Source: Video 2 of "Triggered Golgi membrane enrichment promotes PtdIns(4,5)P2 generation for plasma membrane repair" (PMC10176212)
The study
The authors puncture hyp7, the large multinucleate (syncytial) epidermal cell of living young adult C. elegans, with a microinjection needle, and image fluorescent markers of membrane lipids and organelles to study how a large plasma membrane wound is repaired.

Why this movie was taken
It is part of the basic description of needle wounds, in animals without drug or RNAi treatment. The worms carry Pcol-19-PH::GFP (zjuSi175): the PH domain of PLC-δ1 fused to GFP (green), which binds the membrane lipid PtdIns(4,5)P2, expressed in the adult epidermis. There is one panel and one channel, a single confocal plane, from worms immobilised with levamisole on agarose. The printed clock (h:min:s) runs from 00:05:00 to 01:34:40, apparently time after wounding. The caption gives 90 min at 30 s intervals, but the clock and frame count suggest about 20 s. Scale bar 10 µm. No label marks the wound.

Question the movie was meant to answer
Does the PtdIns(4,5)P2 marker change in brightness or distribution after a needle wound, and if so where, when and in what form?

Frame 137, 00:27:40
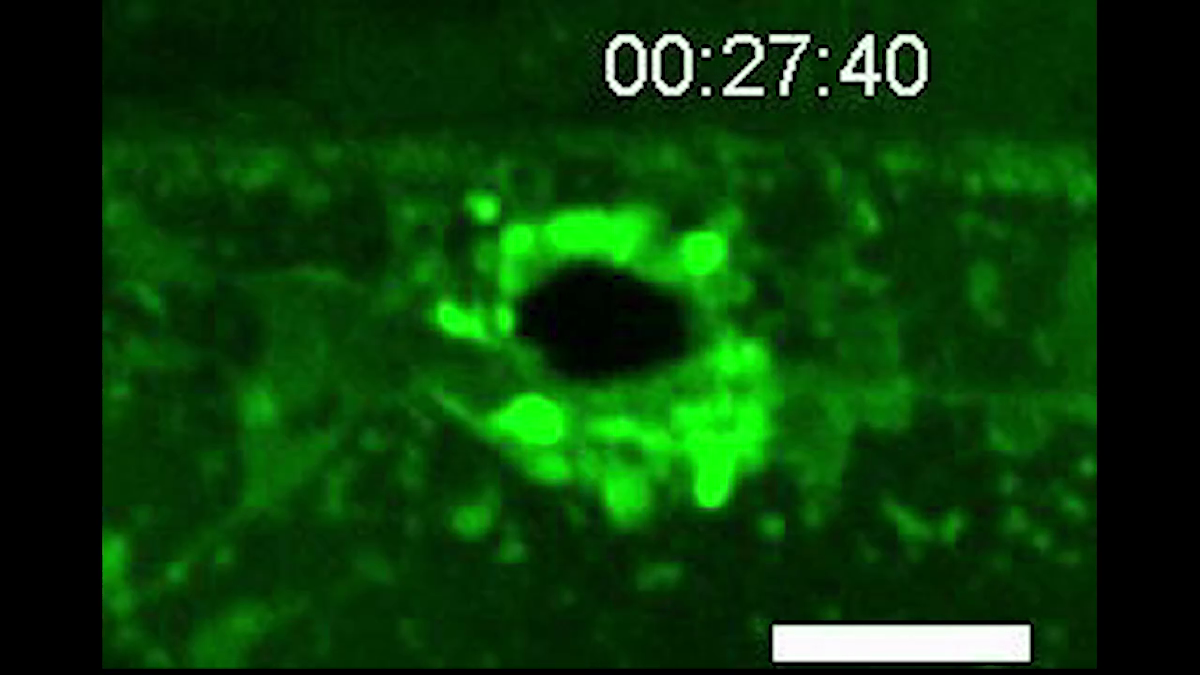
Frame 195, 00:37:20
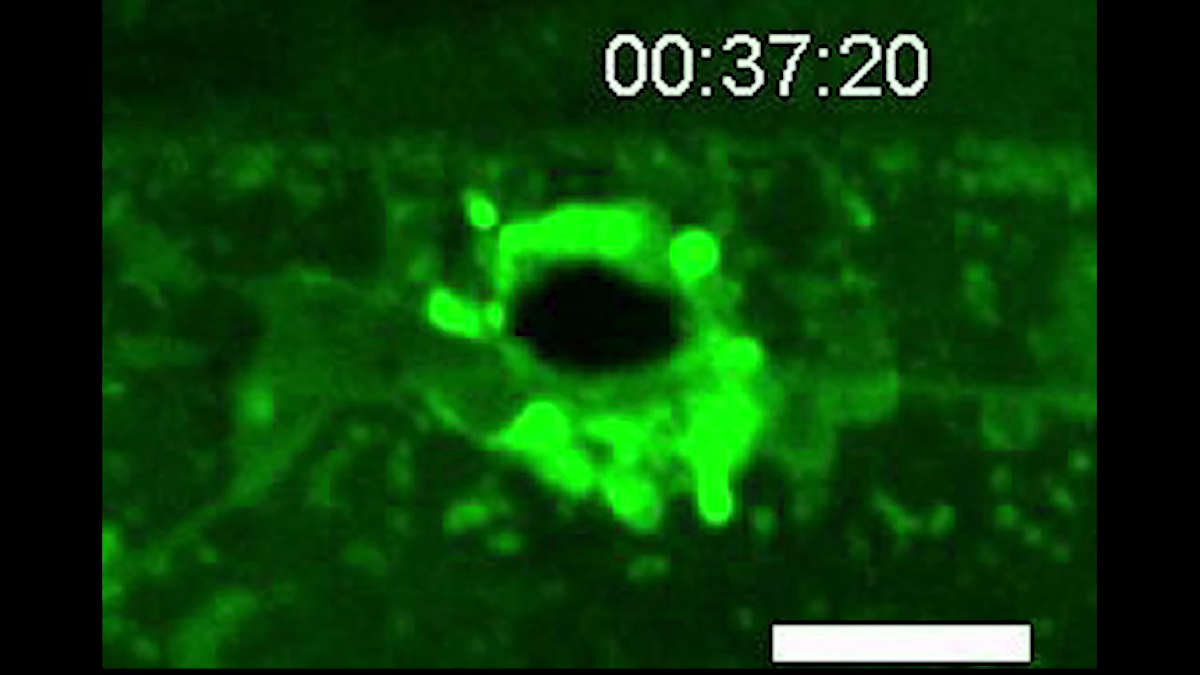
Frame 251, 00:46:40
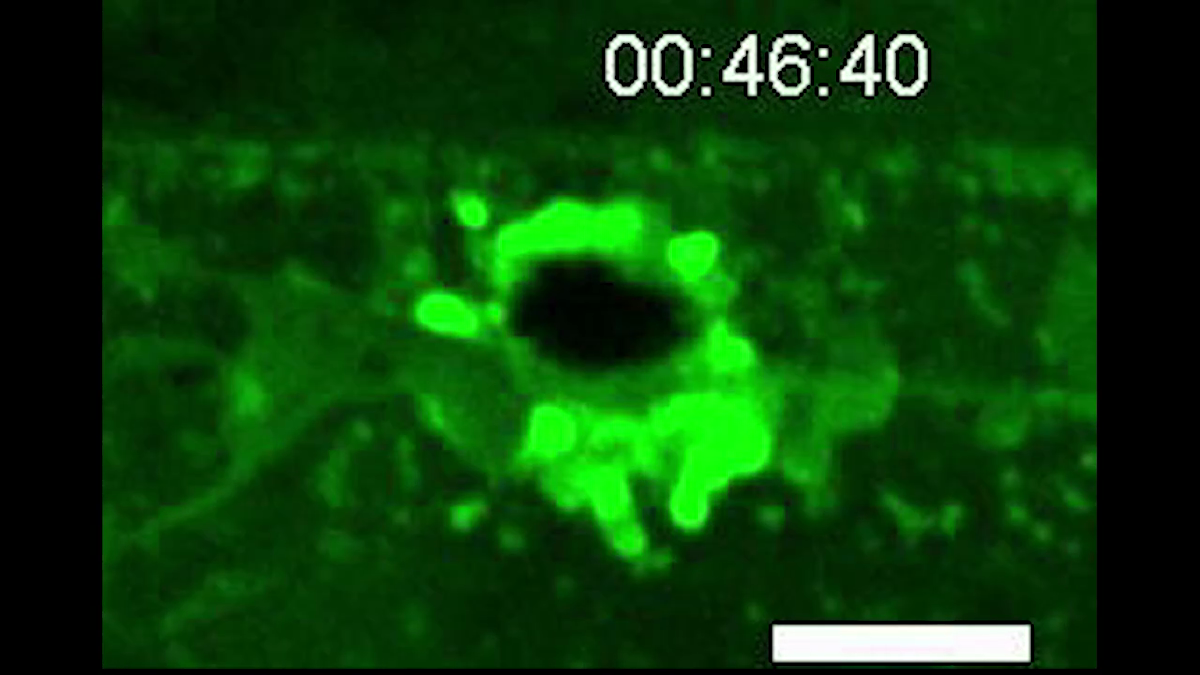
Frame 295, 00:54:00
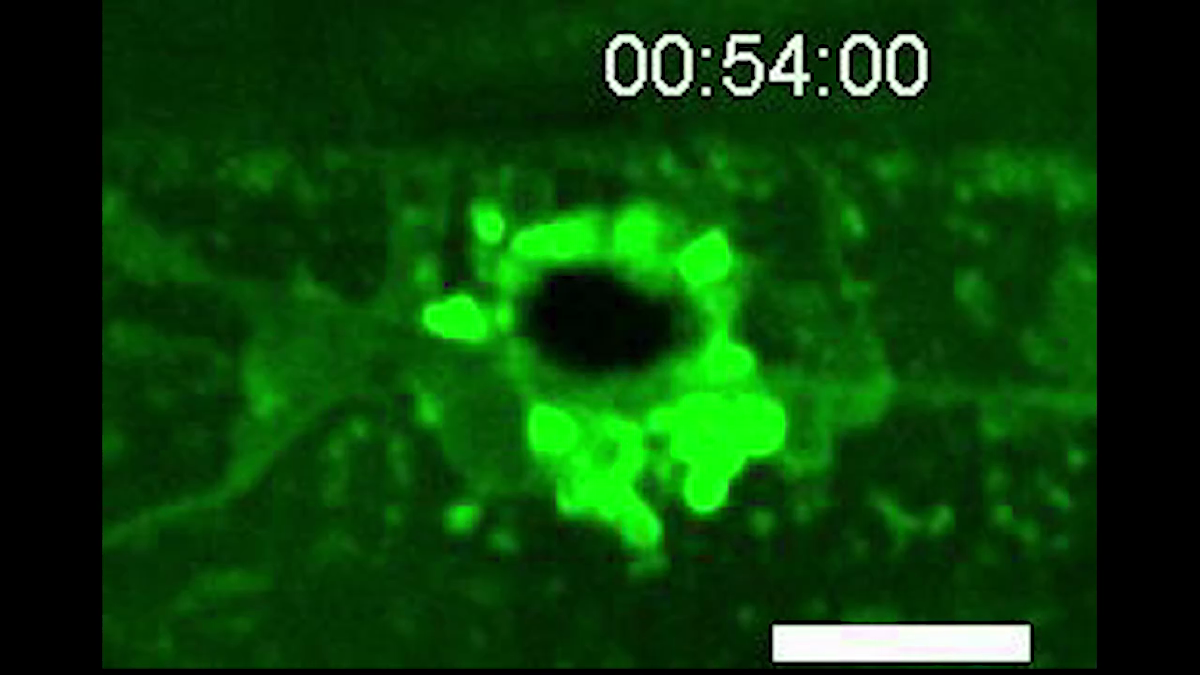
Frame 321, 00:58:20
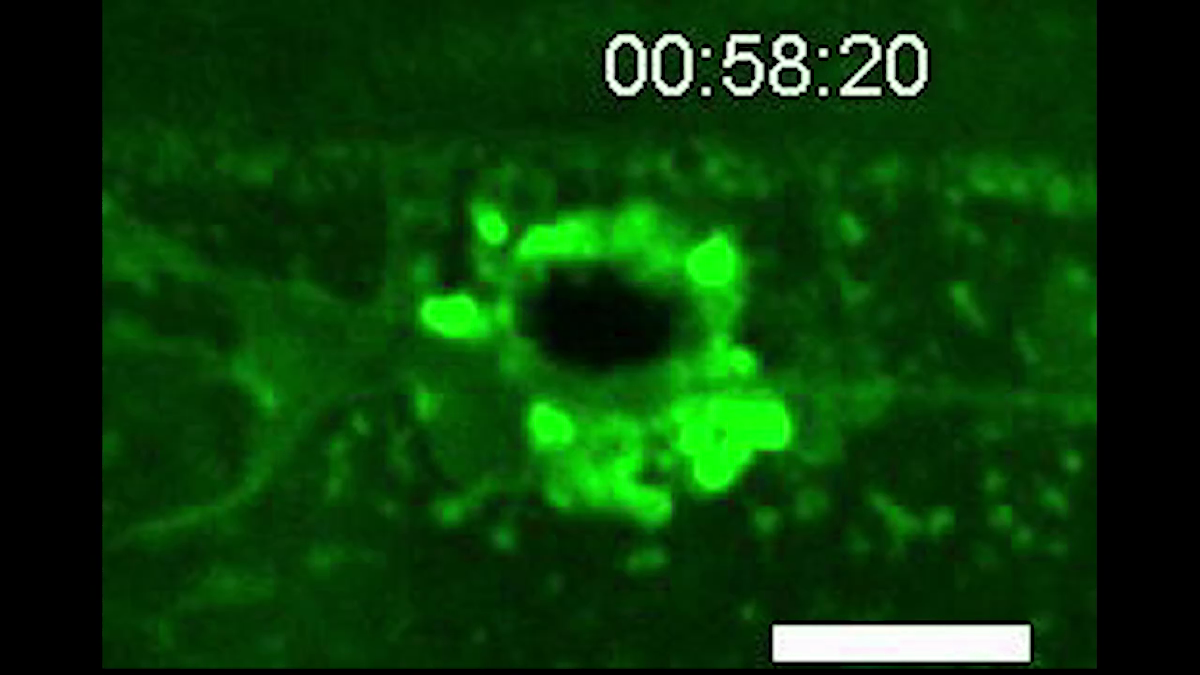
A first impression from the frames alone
The bright collar stays close to the original wound outline while the gap closes inside it through a PtdIns(4,5)P2-poor zone. Seen: by about 1:14 the inner outline of the collar is close in size and place to the black gap at 5 min. The remaining hole sits well inside it, separated by a dim annulus. Early on the bar nearer the body edge abuts the hole; a dim zone opens there only after about 1 h, later than on the far side (about 27 min). Inference: the collar may be a record of the first wound edge, and the repairing edge may be a different membrane, with little of this lipid, that advances past it. Known: PtdIns(4,5)P2 normally supports cortical actin, so a probe-poor advancing edge is not the simplest expectation. Alternatives are a thin sheet giving little signal in one plane, out-of-focus light, or a sloping funnel-shaped wound wall.

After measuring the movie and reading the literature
Wound gap closes inside a bright collar
In one needle wound in worm skin, a bright lipid-marker collar ends up close to the first wound outline while dimmer material fills the hole inside it, and most of that filling is at least as bright as uninjured membrane, so it is not shown to lack the lipid.

What cannot be tested comes first. These movies are single planes, no movie that shows the dim annulus carries a general membrane marker, and there is no actin channel. Whether the annulus is one thin layer, a sloping wall or a special membrane stays open.

In the one wound of the main movie, a needle hole of about 41 µm2 shrinks to about 12 µm2 over 65 min while a bright PH::GFP collar builds around it. The first reader proposed that the collar marks the original outline and that the gap closes inside it through a zone poor in PtdIns(4,5)P2.

The geometry is partly right. After registration the late collar's inner outline lies on average within 0.1 µm of the 5 min gap outline, with a mean absolute difference of 0.35 µm and single directions off by up to 1.3 µm. Registration error is as large, so the better evidence is the unregistered upper side: the collar edge stays at 2.7 to 3.0 µm while the gap edge moves from 2.4 to 1.9 µm. The lower side goes against a strictly fixed collar: bright signal moves inward to 2.4 µm at 32 min, then a clear edge re-forms near 3.2 µm. The order, lower side first and upper side later, is right.

The lipid reading fails as worded. The newly filled area has a median of 102 to 128 grey levels, about twice intact hyp7 (54 to 60) and roughly half the collar. Exceptions are the upper side at 93 min, which is about intact, and its innermost part, which is below intact. Collar halo does not explain the whole zone; a sloping wall could.

The pattern repeats in 1 of 3 testable movies. In Video 10, PH-positive lobes grow into the hole inside a bright ring, brighter than intact epidermis from 15 min but not at 5 to 10 min. Early on they hold little TGN-38; that is one wound and a noisy channel. In Videos 3 and 7 the filling is about as bright as its surround. In Video 3 the PH-to-myr ratio is lower across the wound than in intact membrane, but similar in filling and surround, so a special lipid-poor leading edge is not supported.

The source paper shows this wound in Fig. 1B and reports peripheral recovery followed by coverage; I found no description of collar against gap in what I read. The nearest known result is a persistent ESCRT-III perimeter at large hyp7 wounds. What remains is a modest measured detail: heaped membrane near the margin with thinner, lipid-positive material filling inward, about 55%. The test is a PH and membrane-marker z-stack.

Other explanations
1. Sloping wound wall or depth/focus change (about 25%): fits the graded upper annulus and brightness steps near 45 to 58 min; against it, plateaus in the lower shelf and lobed shelves in Video 10 while the rest of the field stays sharp. Untestable without z.
2. A different, PtdIns(4,5)P2-poor repair membrane (about 12%): most of the filling is not below intact brightness. For it: the innermost upper zone is below intact, and in Video 3 PH:myr is lower in new wound membrane than in intact membrane (1.2 to 1.4 against 1.9 to 2.2 at frames 49 to 99). The surround is similarly low (1.1 to 1.6), so that is wound-wide (arithmetic on a check, sensitive to offset).
3. Halo from the collar as the whole cause (about 5%): at 20 to 37 min signal 0.6 to 0.8 µm inside the upper collar is 23 to 32 and at 1.0 to 1.3 µm 8 to 9; these rise to 70 and 42 at similar collar brightness, while outside values stay near 65 to 75. Outer-edge width is near 0.5 µm most of the time but broadens near 70 min and after 88 min, so late values carry some blur.
4. Drift making the collar look fixed (about 3%): about 0.6 µm at most at the wound.

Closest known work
Nearest opened: PMC13762749 (passages): large hyp7 wounds build a circumferential ESCRT-III assembly that stays at the wound margin for over 1 h, proposed to reinforce the perimeter while vesicles repair the membrane. Same cell and idea of a lasting perimeter; different marker, no PH annulus in the passages read. PMC10176212 (opened): same movie; peripheral recovery and later coverage. PMC7043892 (passages): hyp7 laser wounds; PH-PLCδ1 signal lost in an area larger than the wound and reorganised within 15 to 30 s; actin rings close with EB1 at the leading edge. PMC9497110 (title and abstract only): review of actin rings. LEFT AS NEW: the measured separation of PH collar and closing gap, and the brightness of the filling, in 1 wound with a second wound that resembles it.

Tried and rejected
Single-region phase correlation gave inconsistent drift; replaced by patch tracking and affine fits, still poor late. First Video 10 analysis failed on panel size, redone in a check. The V6 and V7 parts of a check did not run; redone in a check, where the V6 mask leaked outside the gap and is discarded. V7 values are approximate because its green is read from a merge. Video 3 intact red falls towards its offset in later frames, so only frames 49 to 99 are used for ratios. Whole-zone halo rejected by the inside/outside comparison.

